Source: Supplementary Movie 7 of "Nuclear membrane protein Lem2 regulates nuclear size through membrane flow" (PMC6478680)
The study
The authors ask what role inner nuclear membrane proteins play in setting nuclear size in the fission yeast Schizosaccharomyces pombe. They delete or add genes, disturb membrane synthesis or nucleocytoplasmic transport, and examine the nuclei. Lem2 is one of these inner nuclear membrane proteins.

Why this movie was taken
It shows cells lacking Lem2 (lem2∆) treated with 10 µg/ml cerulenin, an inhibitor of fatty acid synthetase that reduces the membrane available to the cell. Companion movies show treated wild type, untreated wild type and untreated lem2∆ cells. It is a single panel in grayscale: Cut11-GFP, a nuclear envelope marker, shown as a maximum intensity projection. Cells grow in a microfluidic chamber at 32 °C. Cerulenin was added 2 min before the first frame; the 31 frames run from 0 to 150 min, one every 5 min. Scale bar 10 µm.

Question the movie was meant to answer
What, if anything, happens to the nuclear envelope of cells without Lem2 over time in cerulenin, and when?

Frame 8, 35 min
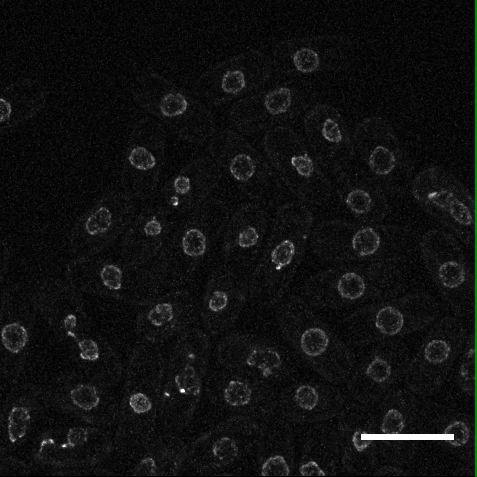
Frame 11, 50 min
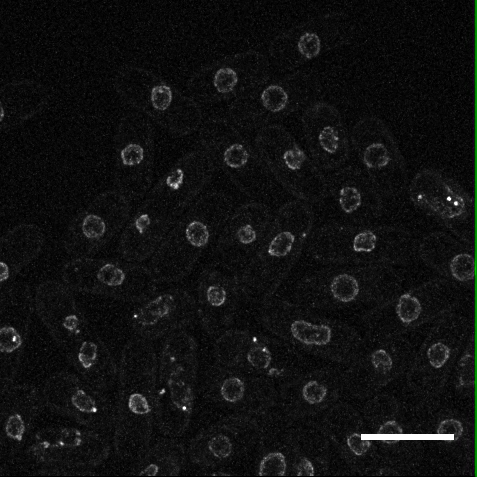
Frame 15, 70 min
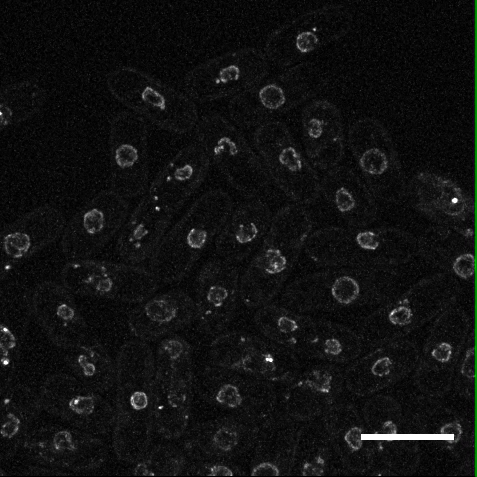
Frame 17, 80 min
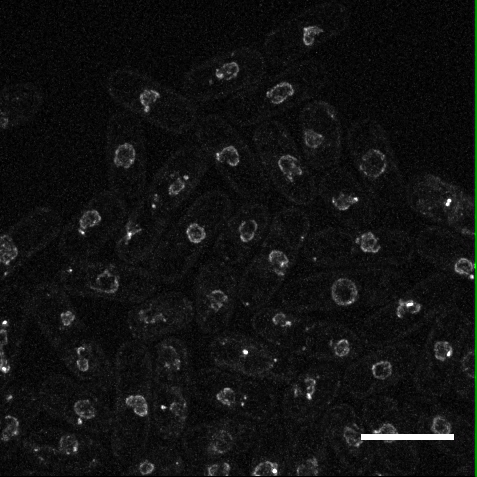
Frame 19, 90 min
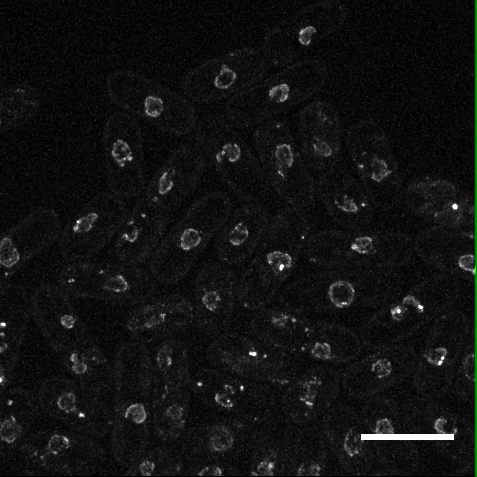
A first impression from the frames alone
Nuclei without Lem2 fail one at a time in abrupt steps, while the population curve looks gradual. Single interphase nuclei hold a full, round rim and then lose a large part of their outline within one or two 5-min intervals, at times scattered from about 30 to 90 min. The lower-left nucleus fell from about 7.6 to 5.2 µm² in 5 min. The right-edge round nucleus is large at 70 min and compact by 75-80 min. Tracked nuclei kept total Cut11, so pores crowd together. Simple growth arrest would give slow shrinkage. A threshold event fits better (inference): a rupture releasing nuclear contents, or sudden drainage of envelope membrane into the ER, which Lem2 is reported to limit. The slowly falling median would then mainly reflect staggered failure times.

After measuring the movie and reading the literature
Nuclei without Lem2 shrink at staggered times
When fat synthesis is blocked in fission yeast lacking the protein Lem2, nuclei begin to shrink at scattered times, so the smooth average hides when each one fails, but truly sudden shrinkage was the exception and was rarer still in a second movie.

Two tests the strong claim needs cannot be run here: no marker shows nuclear contents or lipid, and 5-min imaging cannot time a sudden event. A third, repetition in the other treated lem2∆ movie, came out against abruptness.

Fission yeast without Lem2 lose nuclear size when cerulenin blocks fatty acid synthesis. The first reader proposed that nuclei fail one by one in abrupt steps, blurred by averaging. I tracked nuclei and fitted each area trace with a plateau, a ramp of free width and a second plateau.

The staggering holds. In Movie 7, 17 of 19 automatically selected nuclei shrank, with midpoints from 22 to 100 min; a hand-chosen set of 18 gave the same picture. In Movie 3, 18 of 30 shrank, midpoints 37-135 min. Simulated common slow declines do not produce the Movie 7 fits.

The abrupt step mostly does not hold. Only 4 of 17 shrinkers in Movie 7 and 1 of 18 in Movie 3 fitted a loss within 10 min. The lower-left nucleus is the clear case, 7.1 to 4.9 µm² between two frames; the topmost takes about 40 min. Median duration was 20 min in Movie 7 but 60 min in Movie 3 (p=0.016), and added noise does not close the gap. These movies differ in strain and display, with one field each, so I cannot say which is typical.

Shrinkage of this kind was not confirmed in treated wild type, untreated wild type or untreated lem2∆. My tracker flagged 3 of 41, 0 of 16 and 8 of 26 there; by eye these were mitoses, broken tracks or unstable outlines.

What is seen is smaller nuclei with crowded Cut11. Its sum stayed near constant or rose in 11 of 15 tracks and fell by more than 10% in 4. What is inferred is the cause. Membrane outflow and blebbing, the authors' explanation, fits best with their electron micrographs and brefeldin A rescue. Rupture is not excluded, but Hirano and colleagues found random interphase leakage in lem2∆ lnp1∆ and not in lem2∆ alone, without cerulenin.

The paper already says "rapid shrinkage" and shows single nuclei shrinking, but plots mean volume. I did not view Supplementary Figs 4, 5 and 7-10. What remains new is modest: onset is scattered by over an hour, so the mean curve understates how fast many nuclei shrink, chiefly in Movie 7. An import reporter and an ER marker at 10-30 s intervals would decide between outflow and rupture.

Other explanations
(1) Transient rupture with loss of contents: 15%, not excluded, because no import reporter exists in this movie. For: a few losses within one interval; wrinkled or cup-shaped nuclei after. Against: EM membranes called intact (few cells, thin sections); interphase leakage seen in lem2∆ lnp1∆ but not lem2∆ alone, without cerulenin; most losses take longer than 10 min; the clearest step stays smooth (solidity 0.95 to 0.95), where a rupture without membrane loss should leave folds.
(2) Projection or segmentation artefact: under 10% for the shrinkage as a whole, higher for any one 5-min step, since folded nuclei change projected area. Against: loss persists, the ring outline gives the same median width, controls do not shrink in this way on inspection.
(3) Smooth decline at one common rate and time: rejected in Movie 7. Slow ramps with different onsets do describe many Movie 3 nuclei.
(4) Missed mitosis: not seen in the 18 followed nuclei (a check gallery); one late fragmentation (frame 25 on, track 9) looks different and its 19% loss is less sure. It explains one WT flag.

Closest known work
Nearest: PMC6478680 (opened, source): same cells and drug, rapid shrinkage and blebbing, averaged. What is left as new is only the spread of onset times and the single-nucleus duration, measured here. PMC7264229, Hirano 2020 (opened by keyword): lem2∆ lnp1∆ nuclei leak protein at random times in interphase, single lem2∆ do not; same asynchrony, but leakage, no cerulenin. PMC9410708, Lemière 2022 (opened by keyword): osmotic model of nuclear size; cites the source paper; no cerulenin or lem2 test found by those keywords. PMC11253665 (opened by keyword): no match for cerulenin, shrink or 'leakage of'. PMC4813296 (abstract only): fatty acid synthase inhibition blocks envelope expansion in mitosis. No search hit gave per-nucleus shrinkage kinetics; 7 searches of open papers are not exhaustive.

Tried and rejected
First mask broke dim rims, replaced. Low-threshold Movie 3 segmentation inflated areas, replaced. Control drops checked by eye. Noise as the cause of the narrower Movie 7 widths: noise added to Movie 3 left a median of 50 min, 33% <=20 min. 10-min drop size rejected as a step test, and for the ring outline, which jumps on folded nuclei. Starting size as cause of onset: not significant. Not run: import reporter, membrane marker and faster imaging (absent from data); cell-cycle stage; count of blebs against onset; Movie 4.

